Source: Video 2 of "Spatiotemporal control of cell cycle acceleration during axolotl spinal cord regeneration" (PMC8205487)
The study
The authors combine computational modelling with imaging to ask when and where cells change their cell cycle after tail amputation in the axolotl. For this they built AxFUCCI, a fluorescent cell cycle reporter made from axolotl protein fragments.

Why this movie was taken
It is part of testing the reporter in culture, before its use in animals. The cells are AL1, an immortalised axolotl mesenchymal line from a limb blastema, electroporated with AxFUCCI plasmid, which does not integrate into the genome. One transcript encodes two probes: a Cdt1 fragment fused to mVenus (green), designed to be degraded in S and G2, and a Geminin fragment fused to mCherry (magenta), designed to be degraded from mid-mitosis through G1. Both together appear white. Fluorescence is overlaid on brightfield in a single panel, cropped from a larger field to follow one cell; other cells are also in view. Imaged hourly for about 130 h at 25°C; no scale bar or clock is evident in the frames supplied.

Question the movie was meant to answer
How do the two reporter colours in an individual cell behave over time, and how does this relate to its cell cycle?

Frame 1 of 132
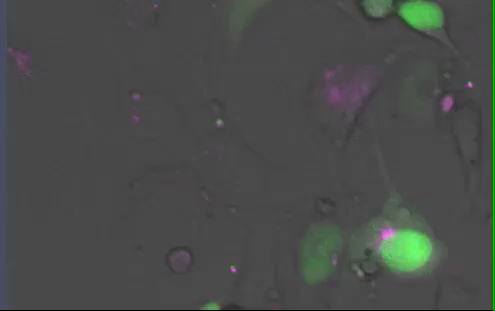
Each AL1 cell reports its cell cycle position through the balance of two protein degradation programmes. Both probes come from one transcript, so changes in their ratio should mainly reflect destruction. In other animals, replication-linked ubiquitin ligases remove Cdt1 once S phase begins, whereas APC/C destroys Geminin from mid-mitosis through G1, together restricting origin licensing to once per cycle. AxFUCCI borrows these degrons: Cdt1-mVenus should mark G0/G1 and Geminin-mCherry S/G2, with overlap where one probe accumulates before the other is cleared. Following one cell hourly tests whether that order holds through division.

The most prominent cell is probably in G1 or G0, since Cdt1-mVenus fills its oval nucleus with no obvious nuclear Geminin-mCherry. Weaker mVenus outlines its cell body and a thin process, so it is still spread and attached rather than rounded for mitosis. The compact mCherry spot lies beside the nucleus and is probably protein held in lysosomes, where mCherry resists breakdown, or an aggregate, not an S/G2 signal. A neighbour has a much dimmer mVenus nucleus, perhaps because it took up fewer plasmids, so brightness alone cannot stage cells. One frame cannot separate cycling G1 from quiescence; only later change can.

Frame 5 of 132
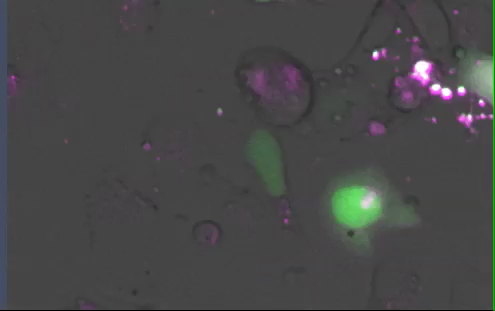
The followed cell stays in G0/G1: over four hours Cdt1-mVenus persists in its nucleus with no diffuse nuclear Geminin-mCherry, so there is no sign yet of the Cdt1 destruction that marks S phase. The compact mCherry body shifts along the nuclear edge and now overlaps the nucleus, looking white there. Because it stays discrete while moving, it is probably a cytoplasmic lysosome or aggregate lying over or under the nucleus, not both probes accumulating at G1/S.

The cell also loses its long process and spreads broad lobes elsewhere, probably remodelling its adhesions and actin as it migrates, while its dim mVenus-positive neighbour glides past.

Another cell, with weak, patchy mCherry, draws in to a spindle, rounds up, then broadens. That could be mitotic rounding or transient detachment; no division is visible. Intensely double-positive beads arriving near a rounded cell are probably debris or dying-cell fragments, so they carry no cell cycle information.

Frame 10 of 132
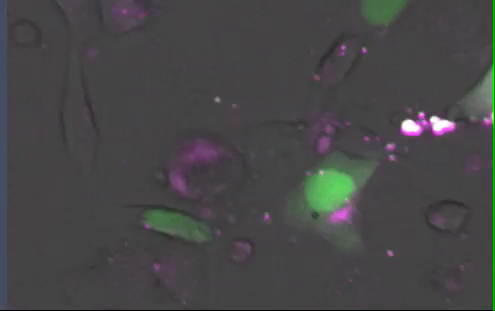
The followed cell remains in G0/G1. Over five more hours Cdt1-mVenus stays strong in its nucleus with no diffuse nuclear Geminin-mCherry, so Cdt1 destruction has not visibly begun. The mCherry body clears the nucleus, losing its white overlap, then travels around the nuclear rim and spreads into an irregular patch. This strengthens the view that it is cytoplasmic, probably clustered lysosomes carried on perinuclear microtubules, rather than accumulating nuclear Geminin.

The same cell pulls in its lobes and later pushes out angular ones on new sides, so active shape change continues without a reporter switch. Its dim neighbour keeps mVenus while skirting the large rounded cell, and its labelled nucleus probably deforms as it squeezes past, then elongates.

The rounded cell stays round without dividing, and its mCherry settles into a crescent around a darker centre. That makes mitotic rounding less likely and suggests cytoplasmic mCherry around a nucleus or vacuole, not an S/G2 nuclear signal.

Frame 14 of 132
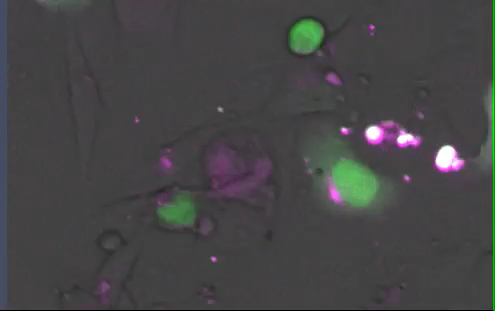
The followed cell stays in G0/G1: its nucleus keeps strong Cdt1-mVenus and gains no diffuse Geminin-mCherry, so the S-phase switch has still not begun. Meanwhile its cytoskeleton reorganises quickly. Within two hours the cell draws out a long mVenus-filled process, then pulls it in within the next hour and spreads toward the opposite side, probably as old adhesions release and new protrusions form. The mCherry body stays at the nuclear rim and compacts again, as expected for a cytoplasmic cluster rather than accumulating nuclear Geminin.

The dim neighbour also keeps mVenus while it turns, narrows and contracts beside the large mCherry cell. That large cell's crescent breaks into uneven patches, with thin processes apparently crossing it, but no daughters form.

A round, mVenus-positive cell enters late, perhaps the one seen leaving earlier. It has no obvious mCherry, whereas a cell entering mitosis should still hold Geminin, so it is more probably loosely attached than dividing.

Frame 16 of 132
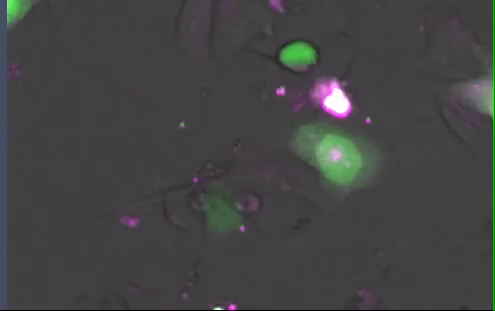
The followed cell remains in G0/G1. Cdt1-mVenus still fills its nucleus, which looks slightly paler against the cytoplasm at the end, but two hours of modest change don't show Cdt1 destruction. Its mCherry body moves from the nuclear rim to the middle of the nuclear outline while staying compact, so it is probably a cytoplasmic cluster carried over or under the nucleus, not Geminin accumulating in it.

The dim neighbour loses mVenus intensity step by step as it broadens. Flattening could spread the signal through a thinner cell. Early S-phase Cdt1 loss is also possible, but no nuclear Geminin-mCherry accompanies it yet.

The large mCherry cell loses its rounded form and its signal becomes faint without visible daughters, favouring respreading over mitosis. The round mVenus cell turns angular, then compact again, as expected of unstable adhesion.

The double-positive beads gather into one mass within an hour, perhaps swept together or engulfed by a motile cell.

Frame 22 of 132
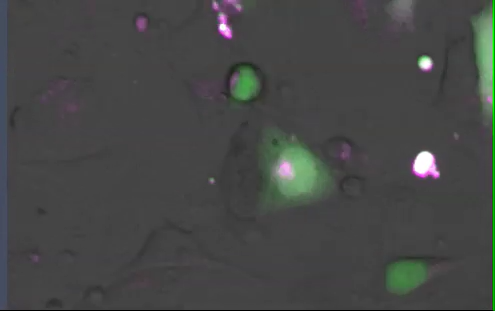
The followed cell is probably near the end of G1. Cdt1-mVenus persists in its nucleus for six more hours, but diffuse Geminin-mCherry is creeping in: away from the mCherry body, the nuclear mCherry-to-mVenus ratio was steady near 0.2 for the first 13 hours and now reaches about 0.46, mostly because mCherry rises while mVenus sags only slightly. APC/C-Cdh1 may therefore already be weakening while steep Cdt1 destruction has not visibly begun. The mCherry body moves off the nucleus, spreads along one side and returns over it, behaving like a mobile cytoplasmic cluster. Midway, the nucleus shows a lengthwise crease, then regains a single smooth outline as the cell becomes triangular; this is probably transient folding under cytoskeletal or neighbour pressure, not division.

The dim neighbour's mVenus recovers as it narrows and migrates, then rounds up. This argues against the earlier possibility of S-phase Cdt1 loss and favours flattening. Its mCherry stays peripheral, so the rounding is probably weak adhesion, not mitosis.

The other compact mVenus cell elongates, slides past the followed cell and respreads with a trailing process, confirming that it is motile. The double-positive beads separate again within an hour of gathering, so they were probably not engulfed together.

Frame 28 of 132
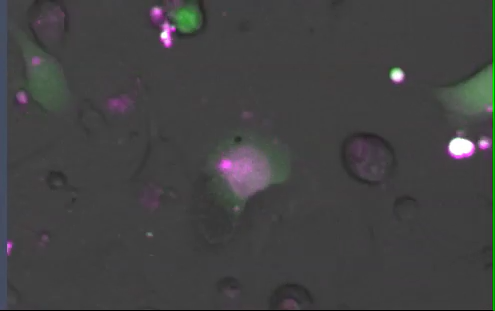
The followed cell is now probably crossing from G1 into S phase, which also rules out lasting G0 arrest. Nuclear Cdt1-mVenus falls while diffuse Geminin-mCherry rises: the nucleus passes through a mixed, nearly white state over about three hours, then becomes mCherry-dominant by the end. The paleness at the previous frame was probably the start. The likely logic is that APC/C-Cdh1 shuts off, letting Geminin accumulate, before replication-linked ligases clear Cdt1. DNA synthesis itself isn't labelled here.

Dim mVenus persists in the cytoplasm, perhaps because Cdt1 destruction acts mainly in the nucleus. The mCherry body stays distinct as it moves around the nuclear rim, supporting its reading as a separate cytoplasmic cluster. The cell remains attached, reshaping without mitotic rounding.

A double-positive cell contracts and brightens into a small mass within hours, perhaps dying, so its colour is unsafe for staging. A weak, patchily mCherry-positive cell rounds up without visible division.

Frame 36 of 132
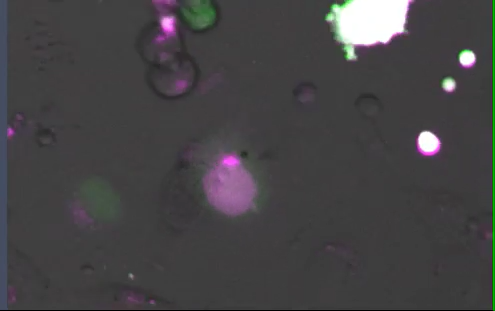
The followed cell has completed its reporter switch and is now in S/G2. Its nucleus stays evenly Geminin-mCherry-positive for eight hours and loses its remaining mixed tint, as expected if APC/C-Cdh1 stays off while Cdt1 is destroyed. Cytoplasmic mVenus also shrinks to a faint halo, so the leftover pool probably drains by entering the nucleus for destruction or by slower turnover, though thinning of the cell could contribute. The mCherry body settles at one nuclear pole, perhaps near the centrosome. The probes cannot separate S from G2.

A nearby cell keeps mVenus as it migrates, so the switch belongs to the followed cell, not to the imaging.

The weak, patchy rounded cell noted last time becomes two-lobed within an hour, so its rounding was probably mitotic after all. A second rounded cell likewise becomes two touching bodies, each with mCherry patches, probably cytokinesis. Those patches look cytoplasmic, so they don't stage either cell. The ragged double-positive newcomer is too saturated to stage.

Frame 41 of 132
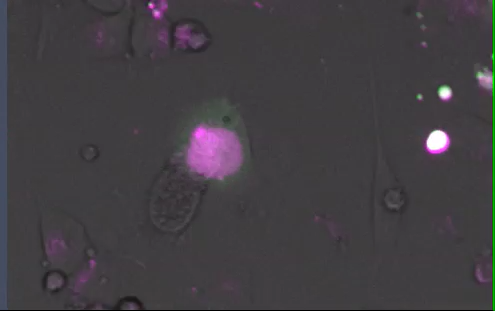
The followed cell remains in S/G2: its nucleus holds Geminin-mCherry for five more hours without regaining nuclear Cdt1-mVenus, as expected while APC/C-Cdh1 stays off and Cdt1 keeps being destroyed. Nuclear mCherry climbs by about a third in these five hours while nuclear area and mVenus barely change. The climb is steady before, through and after a small focus shift, so Geminin is probably still accumulating rather than simply coming into sharper focus. Dim mVenus becomes clearer again in a cytoplasmic lobe, so the earlier idea that this pool was draining is weakened; it more probably escapes nuclear destruction and looked fainter through thinning or focus. The cell stays attached, and the mCherry body keeps to its nuclear pole.

The two-lobed rounded cell narrows to a thin bridge, then its halves press together along a flat border. Two flattened cells, each with an mCherry patch, later lie side by side nearby. They are probably the daughters respreading, which strengthens the cytokinesis reading, though hourly gaps leave identity uncertain.

Two migrating cells keep mVenus until they leave view, again showing that cells cycle asynchronously.

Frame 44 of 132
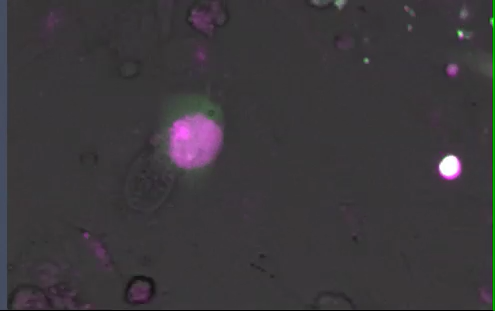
The followed cell stays in S/G2: its nucleus keeps strong, diffuse Geminin-mCherry for three more hours without nuclear Cdt1-mVenus returning, so APC/C-Cdh1 is probably still off and Cdt1 destruction still on. Dim mVenus persists in a cytoplasmic cap beside the nucleus, further support for a pool that escapes nuclear destruction. The intact nuclear outline and attached, asymmetric cell body give no sign of mitosis. The mCherry body moves inward from the rim to overlie the nucleus, so it had not permanently settled at the pole, as expected of a mobile cytoplasmic cluster.

Nearby, a small round double-positive body becomes mCherry-dominant and compact within a few hours, though its identity across the first hour is uncertain. This is probably not an S-phase switch: in a dying cell or fragment, acidification would dim mVenus before mCherry. The larger saturated body neither divides nor spreads, fitting debris or a dead cell.

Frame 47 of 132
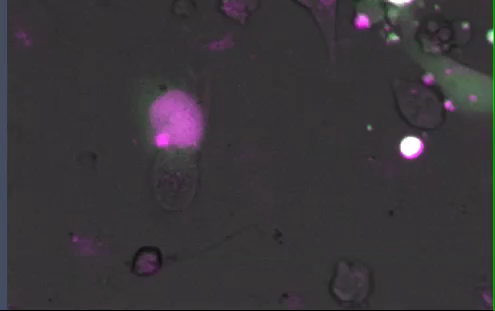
The followed cell remains in S/G2: over three more hours its nucleus keeps diffuse Geminin-mCherry and regains no nuclear Cdt1-mVenus, so the destruction programme has not reset. Its outline changes from round to oval but stays smooth, and the cell has not rounded for mitosis. The mCherry body slides from over the nucleus to its rim and condenses into a compact spot, while the diffuse nuclear signal barely changes. This again separates a mobile cytoplasmic cluster from the nuclear reporter pool. A granular, almost unlabelled oval swings around the nucleus yet stays in contact, probably an adherent neighbour, though a lobe of the same cell is possible.

A migrating cell advances a broad mVenus-filled extension into view. Its nucleus isn't clearly visible, so cytoplasmic mVenus cannot stage it. mCherry-rich bodies lie along or over it, perhaps lysosomes or captured debris. An unlabelled cell moves in beside it within an hour, whereas the saturated body drifts without spreading, as expected of dead material.

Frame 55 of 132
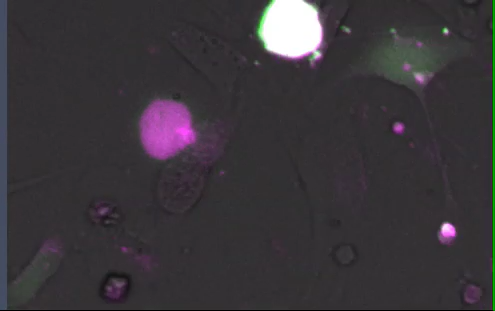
The followed cell remains in S/G2. Its nucleus keeps strong, diffuse Geminin-mCherry for eight more hours without regaining nuclear Cdt1-mVenus, and it stays intact, so the APC/C reset at mitosis hasn't begun. Cytoplasmic mVenus thins to a faint halo, perhaps through spreading, focus or slow turnover. The mCherry body crosses over the nucleus to the opposite rim, again like a mobile cytoplasmic cluster.

The granular oval now connects to a faintly mCherry-speckled region and a process leading away, which favours an adherent neighbour over a lobe of the followed cell.

The unlabelled cell becomes two touching round bodies within an hour, probably cytokinesis, though a second cell arriving is possible.

The migrating mVenus cell becomes triangular, then trails a long, thin process. Several mCherry-rich bodies travel with it, supporting lysosomes or engulfed debris. The smaller saturated body shrinks and becomes mCherry-dominant, probably degradation rather than a cell cycle switch; the large double-positive mass entering view is too saturated to stage.

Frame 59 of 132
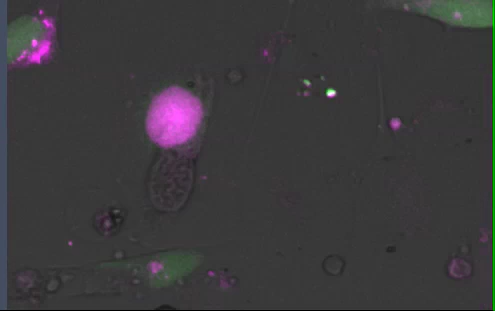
The followed cell remains in S/G2: its nucleus keeps Geminin-mCherry and regains no Cdt1-mVenus, so APC/C is probably still off. The mCherry body slides from the rim to the middle of the nuclear outline over about three hours, so the bright centre is probably this cytoplasmic cluster overlying the nucleus. The nucleus rounds slightly but stays intact, without mitotic rounding.

The granular oval now looks more like an unlabelled neighbour's nucleus than a whole cell, with mCherry-speckled cytoplasm beside it. Its texture becomes coarse and thread-like, perhaps chromatin condensing toward mitosis, though sharper focus could do this.

The triangular mVenus cell retracts its long tail within two hours, then elongates and moves away, as expected when rear adhesions release. Another mVenus cell flattens and dims, then narrows into a bright spindle, consistent with thickness changing its signal. A newcomer's mVenus-filled region is bordered by mCherry granules. If that region is its nucleus, it is in G0/G1, and its granules are probably lysosomal.

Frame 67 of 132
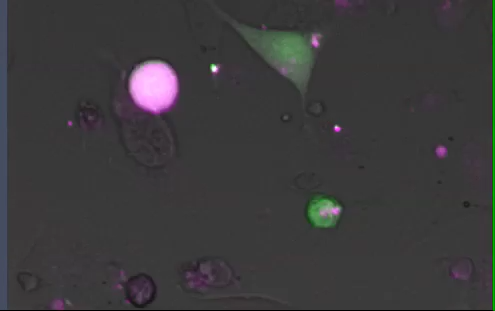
The followed cell is probably entering mitosis. It keeps a Geminin-mCherry-positive nucleus and stays attached for about seven hours, with fine threads at its edge just beforehand, then within one hour becomes a compact, much brighter sphere, smaller across than its flattened nucleus had been. Loosened adhesions and cortical actomyosin tension probably drive this rounding. The sphere is now nearly white, partly because its mCherry saturates the display. Nuclear envelope breakdown would mix Geminin-mCherry with the cytoplasmic mVenus pool, but the measurable mVenus in the whole cell also roughly doubles. Either the spread cytoplasm held mVenus too thin to register, or Cdt1-mVenus is already reaccumulating, as Cdt1 does from M phase in other cells (PMC4370595). Retained Geminin fits a stage before APC/C destroys it. The mCherry-dominant phase thus lasted about 41 h from when mCherry overtook mVenus, an estimate of S/G2. No chromosomes or daughters are visible yet.

The unlabelled neighbour's nucleus keeps both its outline and its coarse, thread-like texture for these eight hours without dividing, so the earlier suggestion of chromatin condensing toward mitosis was probably wrong.

A migrating mVenus cell also rounds and brightens, but its mCherry stays in patches. Without diffuse Geminin, that is more probably detachment than mitosis.

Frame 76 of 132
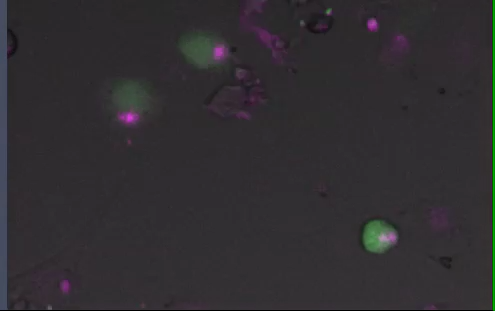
The followed cell has completed mitosis, and APC/C has apparently begun to reset its reporter. Within two hours, the bright sphere is replaced by two touching round daughters that together keep nearly all of its mVenus but no more than half of its mCherry, so both probably enter G1. Sharing out at division would halve both probes per cell, so the selective mCherry loss points to APC/C-driven proteolysis. Clearance is not complete, however. Away from the compact bodies, the daughters' mCherry-to-mVenus ratio starts near 0.7 and is still about 0.5 six hours later, against about 0.2 in the mother's G1, so the last Geminin probably drains slowly as APC/C-Cdh1 stays active. Early mVenus is mostly inherited from the mother. It then falls to less than half, perhaps through spreading, focus or turnover, so nuclear re-accumulation isn't yet clear.

Each daughter keeps a compact mCherry body that later shifts from the centre to the edge. Survival through Geminin clearance strongly supports the earlier reading of a protected cytoplasmic cluster, probably lysosomal and shared between the daughters. They spread apart within an hour, though a faint strand joins their facing tips for about two hours, probably the midbody bridge. They turn angular, then oval, as they reattach and move apart. The unlabelled neighbour is gone from the dividing cell's side an hour after it rounded, perhaps released as its contacts loosened.

The other round mVenus cell stays undivided for nine hours, supporting detachment over mitosis, while a granular, mCherry-speckled cell migrates up to the daughters.

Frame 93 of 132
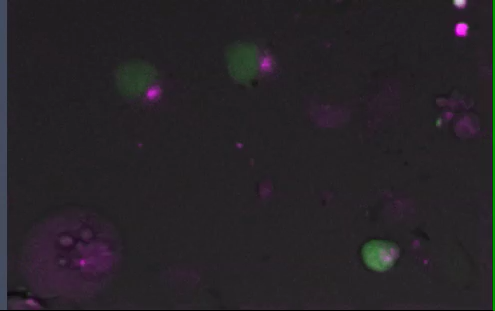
Both daughters settle into G1 or G0 together. Over these 17 hours each keeps Cdt1-mVenus while the last diffuse Geminin-mCherry drains: away from the compact bodies, the mCherry-to-mVenus ratio falls to about 0.2, the mother's G1 level, by about 14 h after division and then stays low. So APC/C-Cdh1 probably remains active and Cdt1 is spared. The mVenus region gains a rounder, clearer edge, as expected if the probe concentrates in each reformed nucleus, though focus could contribute. It stays about four times dimmer than in the mother's nucleus before S phase. Sharing the non-integrating plasmid at division would only halve it, so plasmid loss, lower expression or dimmer imaging probably adds to this. About a day after mitosis neither daughter has switched, which is unsurprising since the mother's G1 also lasted at least 21 h.

Each compact mCherry body stays at the nuclear rim, again separate from the cell cycle signal. The granular neighbour crawls onto one daughter, then leaves without altering its reporter.

The other rounded mVenus cell still has not divided, further weakening mitosis as the explanation. A very large, vacuolated mCherry cell comes in at the edge of view and moves inward over three hours, so it more probably migrated or drifted in than swelled from the small granular cell nearby. Its mCherry reaches the cell edge, so it can't be staged.

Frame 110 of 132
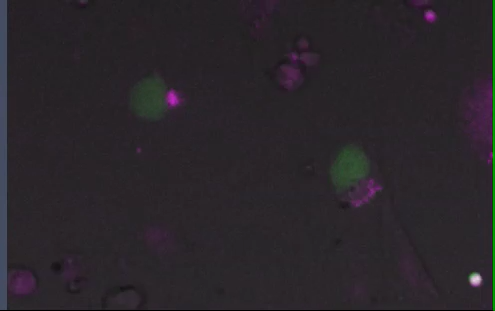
Both daughters remain in G1 or G0 about 41 h after mitosis: each nucleus keeps diffuse Cdt1-mVenus and gains no nuclear Geminin-mCherry, so APC/C-Cdh1 probably stays active. In another AL1 cell filmed with this reporter, both daughters switched to mCherry about 35 h after dividing, so this pair is already slower, but that doesn't establish quiescence.

Their motility diverges despite the shared state. One daughter stays nearly in place, while the other narrows and brightens as it sets off, probably because its nucleus thickens, then migrates steadily away. Its compact mCherry body loosens into separate granules on the forward side of the nucleus. This strengthens the lysosomal-cluster reading and perhaps reflects vesicles dispersing along microtubules as the cell polarises.

The rounded mVenus cell never divides while in view. It pales in its last hours as its mCherry spreads from the compact patch, which could be Geminin joining Cdt1 or granules dispersing, then drifts out of view, so its fate is unknown. A separate swollen, dark-rimmed cell with dim mVenus appears beside it, rounds, turns granular and leaves too, probably loosely attached or dying. The vacuolated mCherry cell reaches the gap between the daughters within three hours and is gone by the sixth, so it is mobile or loosely attached.

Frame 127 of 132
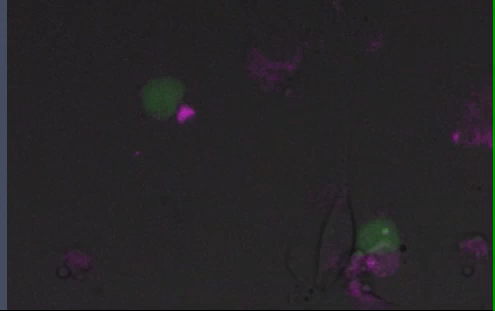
Both daughters remain in G1 or G0 about 58 h after mitosis. Each nucleus keeps diffuse Cdt1-mVenus without gaining diffuse Geminin-mCherry, so APC/C-Cdh1 is probably still active and S-phase Cdt1 destruction hasn't begun. The mother was seen in this state for only about a day before switching, but her G1 start was missed, so quiescence is possible, not shown.

Their different behaviour persists. One daughter barely moves, and its mCherry body stays compact while shifting around the nuclear rim. The other pauses for about three hours, then resumes migrating. Its granules swing from the front to the flank and back, so their link to polarity is looser than the last note suggested.

An elongated, largely unlabelled cell comes alongside the migrating daughter, and mCherry-speckled material now abuts or overlaps it. Some may belong to a neighbour. A pale spot appears over its nucleus only at the end, perhaps an overlying vesicle or debris; it isn't the diffuse signal expected at G1/S.

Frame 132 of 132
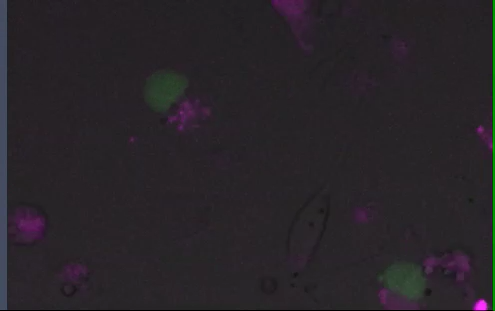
Both daughters end the movie in G1 or G0, about 63 h after mitosis: neither has gained lasting, diffuse nuclear Geminin-mCherry. In the migrating daughter, a whitish patch covers nearly half the nucleus for an hour, slides to its side, then clears, leaving Cdt1-mVenus even again. That is probably mCherry-rich material from a neighbour, or the cell's own granules, crossing over the nucleus, since the mother's G1/S mixing was diffuse and led to lasting mCherry dominance. The earlier pale spot probably also lay outside the nucleus, as a similar speck soon sits clear of it.

The nearly stationary daughter's compact mCherry body loosens into scattered granules over about four hours. This favours clustered lysosomes over one solid aggregate, and further weakens the earlier link between dispersal and migration.

The followed lineage thus shows mVenus, brief overlap, mCherry, then mVenus again after division, as designed, but whether the daughters are quiescent remains unresolved.

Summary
AxFUCCI reads the cell cycle through regulated destruction. Known logic elsewhere is that replication-linked ligases remove Cdt1 in S phase, while APC/C removes Geminin from mid-mitosis through G1. The followed AL1 cell kept Cdt1-mVenus in its nucleus for about 21 h while migrating and reshaping, so it was in G0/G1, and its later switch excluded lasting arrest. Diffuse nuclear mCherry crept up from about 15 h, then at about 21–27 h Geminin-mCherry rose as mVenus fell, probably G1/S. The nucleus then stayed mCherry-dominant for about 41 h, an estimate of S/G2. Near 66 h the cell rounded and both probes filled it, probably as the nuclear envelope broke down, while its measurable mVenus roughly doubled. Within two hours it was replaced by two daughters that kept nearly all the mVenus but no more than half the mCherry, consistent with APC/C-driven Geminin destruction. The remaining diffuse mCherry drained over about 14 h. Both daughters respread and kept mVenus for about 63 h without switching again, one migrating and the other nearly stationary. Compact mCherry bodies behaved independently of the cycle throughout.

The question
In the followed cell, the reporter ran in the designed order: mVenus in G0/G1 (frames 1–22), overlap then mCherry dominance (22–28), sustained nuclear mCherry (to 66), rounding with both probes (67–68), and daughters dominated by mVenus, with a fading diffuse mCherry remnant (69 to about 83) and then mVenus alone in the nucleus (to 132). Division ties the mCherry-to-mVenus reset firmly to mitosis, but the reset is fast at first and slow to finish, so early G1 cells can look mixed. The movie therefore answers how the colours behave clearly, but their relation to cycle phase only partly. DNA synthesis is unlabelled, so G1/S timing is inferred; S cannot be separated from G2, nor G1 from G0. Only one lineage is followed through this sequence, and the mother's G1 start and the daughters' next S phase are missing.

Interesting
1. A compact mCherry body survives Geminin clearance, appears in both daughters and later disperses into granules. It is probably a lysosomal cluster holding degradation-resistant mCherry, though an aggregate is possible (moderately sure). LysoTracker, bafilomycin, or a different red fluorophore would test this. It matters because spots could be mistaken for S/G2 signal.

2. Dim cytoplasmic mVenus persists while nuclear mVenus is lost (frame 44), as also seen in the companion movie of another AL1 cell. Cdt1 destruction may act mainly in the nucleus, leaving a pool that daughters inherit. At rounding, measurable whole-cell mVenus roughly doubled here but stayed level in the companion cell, so some Cdt1-mVenus may also reaccumulate in mitosis, as Cdt1 does elsewhere (PMC4370595), unless thin cytoplasm hid part of the pool (moderately sure of the pool, low confidence in reaccumulation). Photoconvertible Cdt1 fragments, or versions forced into or out of the nucleus, would test this.

3. Both daughters stay unswitched for about 63 h, longer than the mother's observed G0/G1 and despite different motility. In the companion movie both daughters switched about 35 h after division, within a few hours of each other, so the reporter can show re-entry under similar filming. Sisters may share an inherited tendency toward a short or long G1, or this pair may be quiescent or more stressed by imaging (low confidence, one pair each). Longer imaging of many sister pairs with a stably integrated reporter, varied light dose, a CDK2 activity sensor and EdU would separate these.

